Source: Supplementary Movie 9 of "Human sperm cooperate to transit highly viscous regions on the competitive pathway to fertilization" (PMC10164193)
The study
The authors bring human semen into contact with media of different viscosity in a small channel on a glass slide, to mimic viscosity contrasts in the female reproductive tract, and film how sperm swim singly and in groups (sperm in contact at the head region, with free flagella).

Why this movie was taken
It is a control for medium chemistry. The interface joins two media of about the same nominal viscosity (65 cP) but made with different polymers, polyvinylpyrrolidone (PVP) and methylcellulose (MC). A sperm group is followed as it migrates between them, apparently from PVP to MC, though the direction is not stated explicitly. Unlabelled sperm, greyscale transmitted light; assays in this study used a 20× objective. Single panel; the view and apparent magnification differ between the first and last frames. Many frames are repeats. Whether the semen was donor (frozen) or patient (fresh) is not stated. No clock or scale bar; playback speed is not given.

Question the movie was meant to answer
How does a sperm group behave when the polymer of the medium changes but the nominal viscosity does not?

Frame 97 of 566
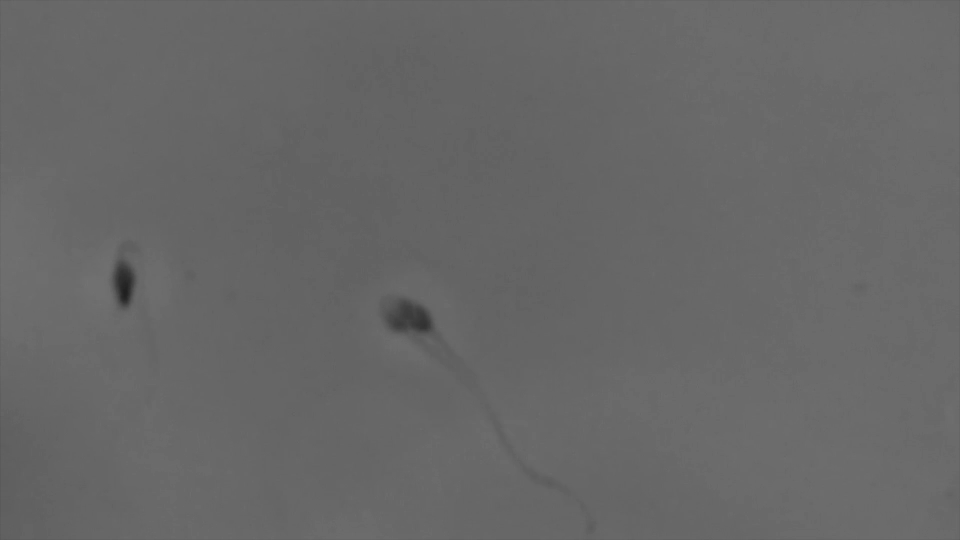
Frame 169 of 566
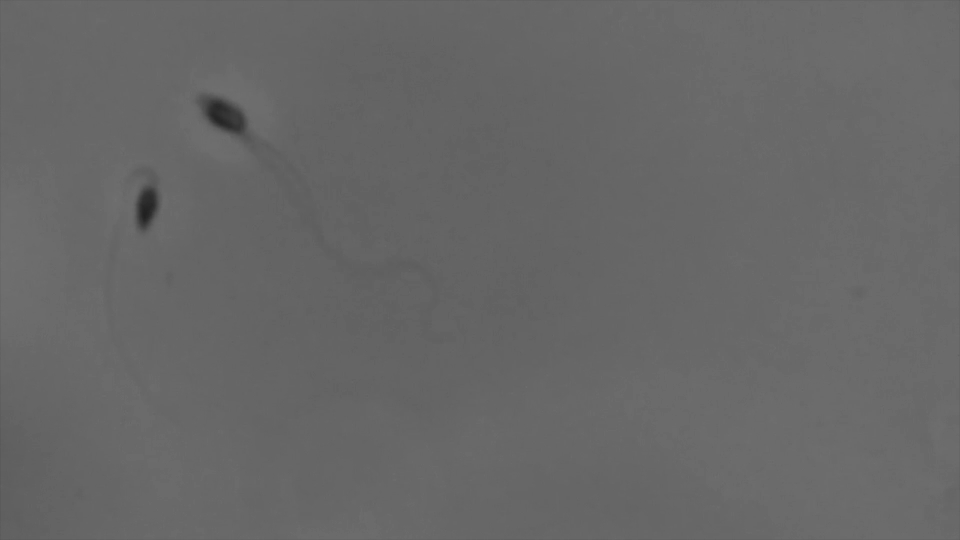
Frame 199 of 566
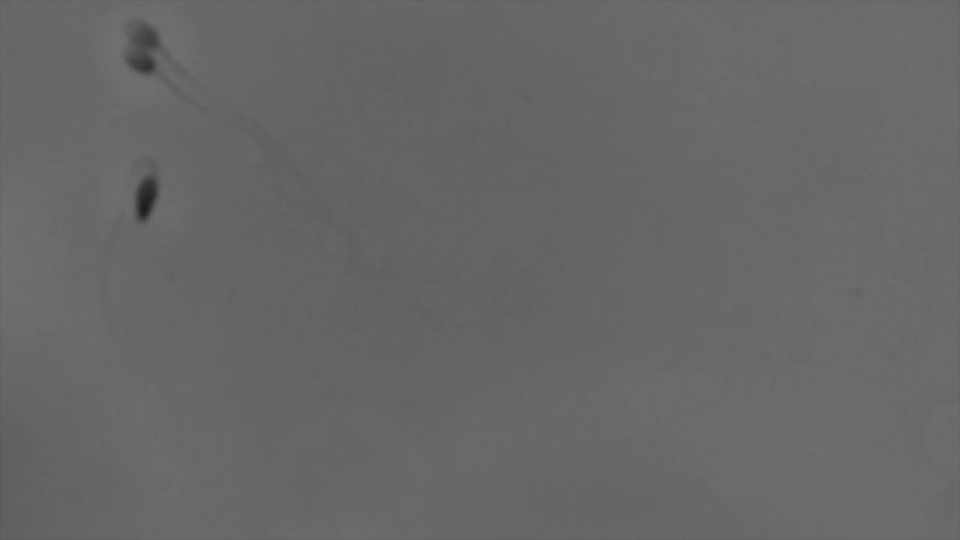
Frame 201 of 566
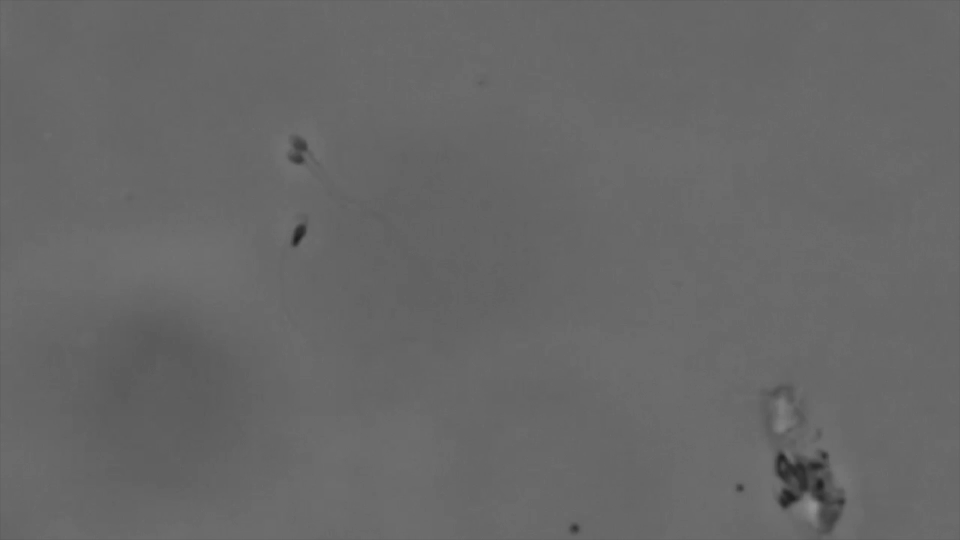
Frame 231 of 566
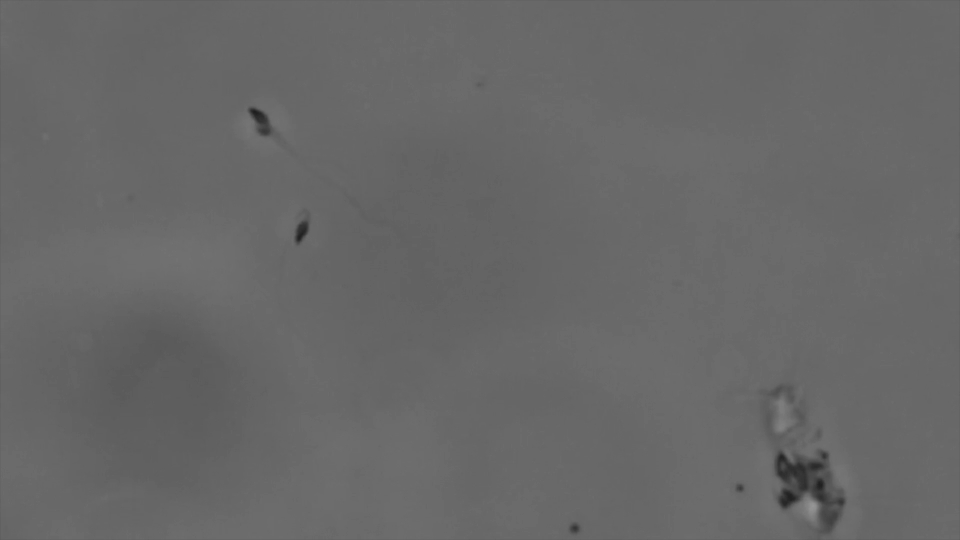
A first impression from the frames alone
Distance swum per half-roll rises by about half, starting before the MC caption. Seen, using the eclipse times already recorded: intervals are about 34, 28, 38 and 33 frames up to frame 173. After that there are six half-turns to frame 560, averaging about 52 frames once the roughly 77-frame hold is removed. Individual intervals are uneven (about 72, then 32 across the hold, then 60, 50, 50 and 46), so rolling does not simply slow at the caption. Swimming pace stays near one head length per 12-13 frames, so advance per half-roll rises from about 2.8 to about 4 head lengths. A change of playback speed would alter both rates together and cannot produce this. The heading also shifts most between about 170 and 330, from roughly 47 to 28 degrees off the image horizontal. Inference: the pair may meet mixed polymer before the labelled entry, with rolling and steering more sensitive to it than speed; wall proximity or drift in the beat are alternatives.

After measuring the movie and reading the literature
Paired sperm roll less often, same speed
In one filmed pair of human sperm joined at the head, half-rolls became about a third rarer partway through while swimming speed hardly changed, but the cause is untested and the end of this film is the same recording as another of the paper's movies that is labelled with a different viscosity.

The tests that would settle the cause are missing: no marker shows where the polymers meet, and no pair was followed as long in uniform medium. The only comparable movie, Movie 10, goes the other way. What follows is one pair.

Two human sperm joined at the head swim side by side, overlap, then reappear with sides swapped. Each overlap is a half-roll. With the 76-frame held image removed, the first four intervals average 33.8 frames and the next six 51.3. By eye 5 of 6 later intervals exceed every early one and one ties; an automatic stagger score gives 4 of 6 with two ties. Speed between the long blocks changes only from 2.01 to 1.88 px per frame, so advance per half-roll rises about 40%, though two short blocks are slower, at 1.60 and 1.66. Repeated frames, zoom and drift do not explain it. The side swap is clear in most crops but weak at about 474-506.

The timing claim is weaker. Only one lengthened interval, 176-241, lies wholly before the caption, and the next is short again. Heading turns from about 48 degrees to 26 and then 9, well beyond frame 330.

Movie 5 begins with the last frames of Movie 9: same pair, same pixel positions, same specks. It extends the record with intervals near 50 frames. It also exposes a conflict, because Movie 9 is described as 65 cP methylcellulose and Movie 5 as 100 cP. If the second is right, the film is not matched in viscosity and slower rolling would be expected, since viscosity lowers rolling frequency in bull sperm. The movies cannot say which label is wrong.

Movie 10's pair hardly rolls in PVP and begins changing orientation before its caption. That counts against a general PVP-to-MC slowing. It could fit nominal viscosity, as its MC is 50 cP, or wandering roll rate. Wall distance is open too: the single neighbour slows and darkens from about frame 140. Beat could not be measured.

The paper mentions reduced rolling in viscous medium and more after dilution; Fig. 3 plots disbanding only, and the supplement's interface captions omit PVP/MC. The nearest paper opened, on single bull sperm, already reports rolling suppressed by viscosity and viscoelasticity and turning when rolling is sparse. The lengthening is real in this pair; a rheological cause is favoured at about 45%, spontaneous drift about 30%. Cause remains undecided.

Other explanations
1. Spontaneous irregular rolling in one pair (about 30%). For: later intervals range 39-65 by eye (37-69 by score), and single intervals return to early length. Against: later mean stays near 50 through Movie 5. Untested: no uniform-medium pair was measured.
2. Wall distance or tilt (about 15%). For: a long eclipse at about 170-190 as the turn begins; the single neighbour slows and turns dark from about 140 (y-speed 0.5-0.9 to 0.18 px/frame). Against: nothing measured; depth is unknown.
3. Passing the single neighbour at about 150-235 (about 6%). For: timing. Against: intervals stay long after it is left behind.
4. Editing or playback (under 4%). For: time lost at cuts 200, 232-235 and 485-496 is not measured exactly. Against: speed and share of new frames do not change 1.5-fold in the main blocks.
5. Slower flagellar beat: could not be tested; no clean beat line.

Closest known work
Nearest opened: PMC8387022 (passages), single bull sperm: higher viscosity (PVP) lowers rolling frequency; viscoelasticity (PAM) lowers the fraction that roll but not the frequency of those still rolling; suppression is reversible; infrequent rolling changes direction. Same: fewer rolls, with turning. Left as new: a joined human pair, followed through a labelled polymer change, with rolling slowing more than speed, n = 1. PMC10164193 (source, passages opened): qualitative reduced or increased rolling of human groups with viscosity. PMC4354980 (abstract only): mouse sperm roll episodically and sparse rolling changes direction, supporting the spontaneous rival. PMC9535079 (abstract only): bull sperm clusters in viscoelastic fluid.

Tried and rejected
Beat frequency from tail kymographs and head wobble: no clean peak; the line near 0.46 cycles/frame is frame duplication. Single sperm as an internal roll clock: it slows and stalls, so it is no matched control. Stage drift over 36-190: rejected. Playback change: disfavoured. Missed eclipses: rejected where alternation is clear, less sure at 474-506. Two tracking attempts on Movie 5 failed and were redone. Movie 10 read by eye only. Continuous rolling and 180-degree rocking are not separated by these projections.

